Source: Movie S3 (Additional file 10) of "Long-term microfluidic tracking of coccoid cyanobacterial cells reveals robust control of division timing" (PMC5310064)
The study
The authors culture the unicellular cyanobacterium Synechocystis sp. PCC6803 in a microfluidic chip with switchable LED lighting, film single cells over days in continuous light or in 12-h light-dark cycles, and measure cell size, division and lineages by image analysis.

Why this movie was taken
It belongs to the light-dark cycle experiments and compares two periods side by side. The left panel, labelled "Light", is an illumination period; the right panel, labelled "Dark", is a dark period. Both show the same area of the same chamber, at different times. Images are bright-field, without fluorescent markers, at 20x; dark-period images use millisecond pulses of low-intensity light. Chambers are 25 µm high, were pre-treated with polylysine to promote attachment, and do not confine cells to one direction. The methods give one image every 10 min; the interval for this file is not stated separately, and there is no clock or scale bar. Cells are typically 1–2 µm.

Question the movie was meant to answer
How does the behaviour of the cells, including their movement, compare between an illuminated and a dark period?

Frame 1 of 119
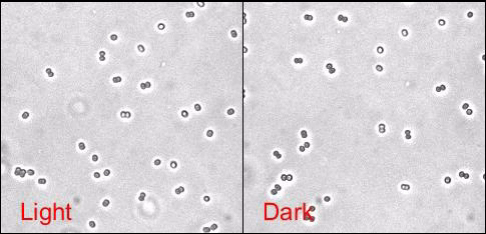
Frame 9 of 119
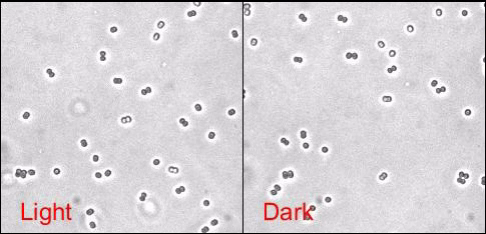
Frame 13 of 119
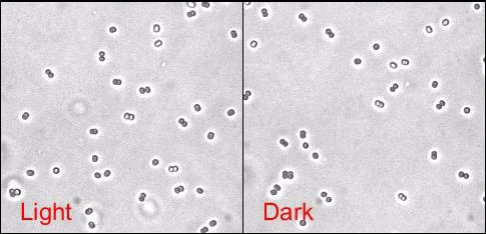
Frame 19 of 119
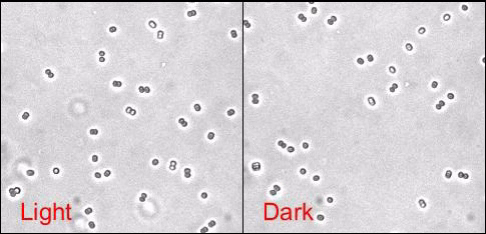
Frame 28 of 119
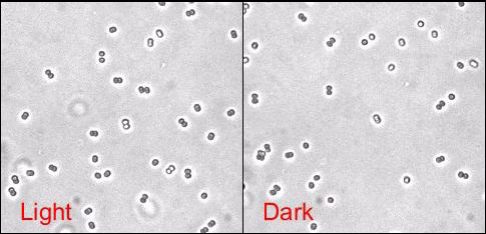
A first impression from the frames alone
Darkness, not light, is the mobile state, and it is mobile from the start with no visible fading. Seen: dark cells, doublets and a quartet relocate from the first few frames to the last, in unshared directions, while most lit cells keep their sites. The earlier measurement gave about a third of dark forms against about a tenth of lit forms shifting per frame. Established: twitching needs ATP for pilus motors, and in other work Synechocystis moves in the dark without bias and blue light can stop motility. Inference: there is no visible run-up or rundown, so fuel (probably respired glycogen) does not limit movement on this time scale. The contrast may be light-strengthened adhesion or light-suppressed pili rather than a dark-induced drive. The brief imaging pulses could also act as a signal.

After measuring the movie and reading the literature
Cyanobacteria move more in darkness, without visible fading
In one filmed field, attached-looking cyanobacteria left their places between frames in 810 of 2792 cases in the dark against 144 of 2845 in the light, with no fading by the last frame; the source paper already reports more dark movement, and the movie cannot show its cause.

The tests that would settle the cause could not be run: there are no killed or pilus-less cells, metabolic mutants, light colours or repeated switches, and only one field with one period of each kind. What follows describes that field.

The cells do move more in the dark. After drift removal, 1309 of 3451 cell-frame events in the dark left their site by the next frame, against 371 of 3641 in the light. Of the sites filled at frame 61, 19 of 33 in the light and 1 of 27 in the dark were still filled without a break 58 frames later. Movers share no direction, so flow or stage motion is not the cause.

Splitting cells by appearance refines this. Some bright-centred cells wander in both panels. The large difference is in dark-centred, attached-looking cells: 144 of 2845 in light and 810 of 2792 in the dark, 5.8-fold, or 4.4-fold by linked tracks. A resting cell has a 9% chance of moving next in the dark and 2% in the light, while a cell that has just moved continues about equally often (0.67 and 0.62). Light therefore seems to keep resting cells at rest; that is inference.

Within the clip there is no fading. Dark-centred departures go from 41 of 179 in the first ten frames to 147 of 462 in the last 18. A slight rise is not excluded, and the set of cells changes as others enter. 'From the start' means the start of the clip, since nothing ties frame 1 to lights-off. Movie S4 has 105 to 109 frames per complete spell, which suggests about one 12-h period here, though the Methods give 10-min intervals.

The mechanism stays open. Pilus-driven movement on stored fuel fits. Loosely held cells jostled by Brownian motion fit some features too: steps tend to reverse, and some cells move even in light. Movie S4 is against a universal release: its doublet keeps its orientation in the dark, and its noisy step counts show little light-dark contrast, 27 of 247 against 33 of 214. That crop may be re-centred, so it does not test displacement.

The source paper already states that cells 'dramatically increased their motility during the dark periods' and had enough energy to move. I found no motility plot or time course in the text, Fig. 3 or the supplements opened. The nearest other paper opened reports unbiased dark motion and arrest in blue light, but speed maintained or reduced in the dark, not raised. What is left is a modest quantification of a published statement.

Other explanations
1. Passive loosening: cells partly detach in the dark and make tethered or near-wall Brownian excursions (0.3). For: reversing steps; ring forms jiggle in small patches even in light; polylysine probably adsorbs less on PDMS. Against: dark-centred cells hop, rest, and reach new sites; mean dark MSD rises from 19 to 139 px2 over lags 1-16, though from surviving tracks only. Not excluded.
2. Order, age or history of the chamber rather than darkness (0.15). For: one period each, order unknown; light objects enlarge from mean 42 to 59 px. Against: sizes at the start are similar (42 vs 44) and the contrast is already present.
3. Flow or stage motion (<0.03). Against: no shared direction, stationary neighbours, drift removed.
4. Different frame interval between panels (0.05). In S4, dark spells have 105 and 108 frames and the complete light spell 109, so intervals look equal there. That is about 6.7 min if each is 12 h, in conflict with the 10 min of Methods. Intervals in this file are not stated.
5. Imaging pulses as a signal: cannot tell; 16 ms exposures, never varied.
The numbers overlap and are not a partition.

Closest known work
Nearest: PMC5310064 (source, opened): same movie, same conclusion, without numbers or a time course found.
Nearest outside it: PMC5340875 (opened): unbiased motion in the dark; speed kept in dark after white light (citing earlier work), down about 40% after green; very few motile cells in blue. Same: undirected dark movement, arrest by some light. Differs: phototaxis plates, short dark switches, and dark not more mobile than white light.
PMC3763999 (opened): displacement without light on EPS-covered surface, used for a model.
PMC7690835 (opened): review; blue light stops movement and favours biofilm, with Cph2 and c-di-GMP: a possible light brake.
PMC12288463 (opened): review; blue light raises c-di-GMP and represses a minor-pilin operon.
PMC8609350, PMC4758948 (opened): no dark-motility passage found with the words searched.
Left as new: only the numbers, the persistence over the clip and the class split.

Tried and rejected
Flow and stage drift: rejected. Repeated frames: none. Matching light-end and dark-start layouts to find the order: uninformative, since the matcher failed its own control (4/28). First class split by mean intensity put all light cells in one class and crashed; replaced by maximum interior intensity. Movie S4 centroid steps >6 px: 33/214 dark vs 27/247 light, medians 0.67 vs 0.62 px; at face value little contrast, but contaminated by segmentation failures (paired jumps out and back) and a possibly re-centred crop, so not counted for or against. Fall of apparent ring-form movement in light (-0.60): largely growing static cells acquiring bright centres, so not taken as a decline and not a clean positive control for the dark trend. Early light movement (30/265) as settling after a dark period: too few cells and unknown order. Searches for dark ATP, diel motility and adhesion gave nothing closer.

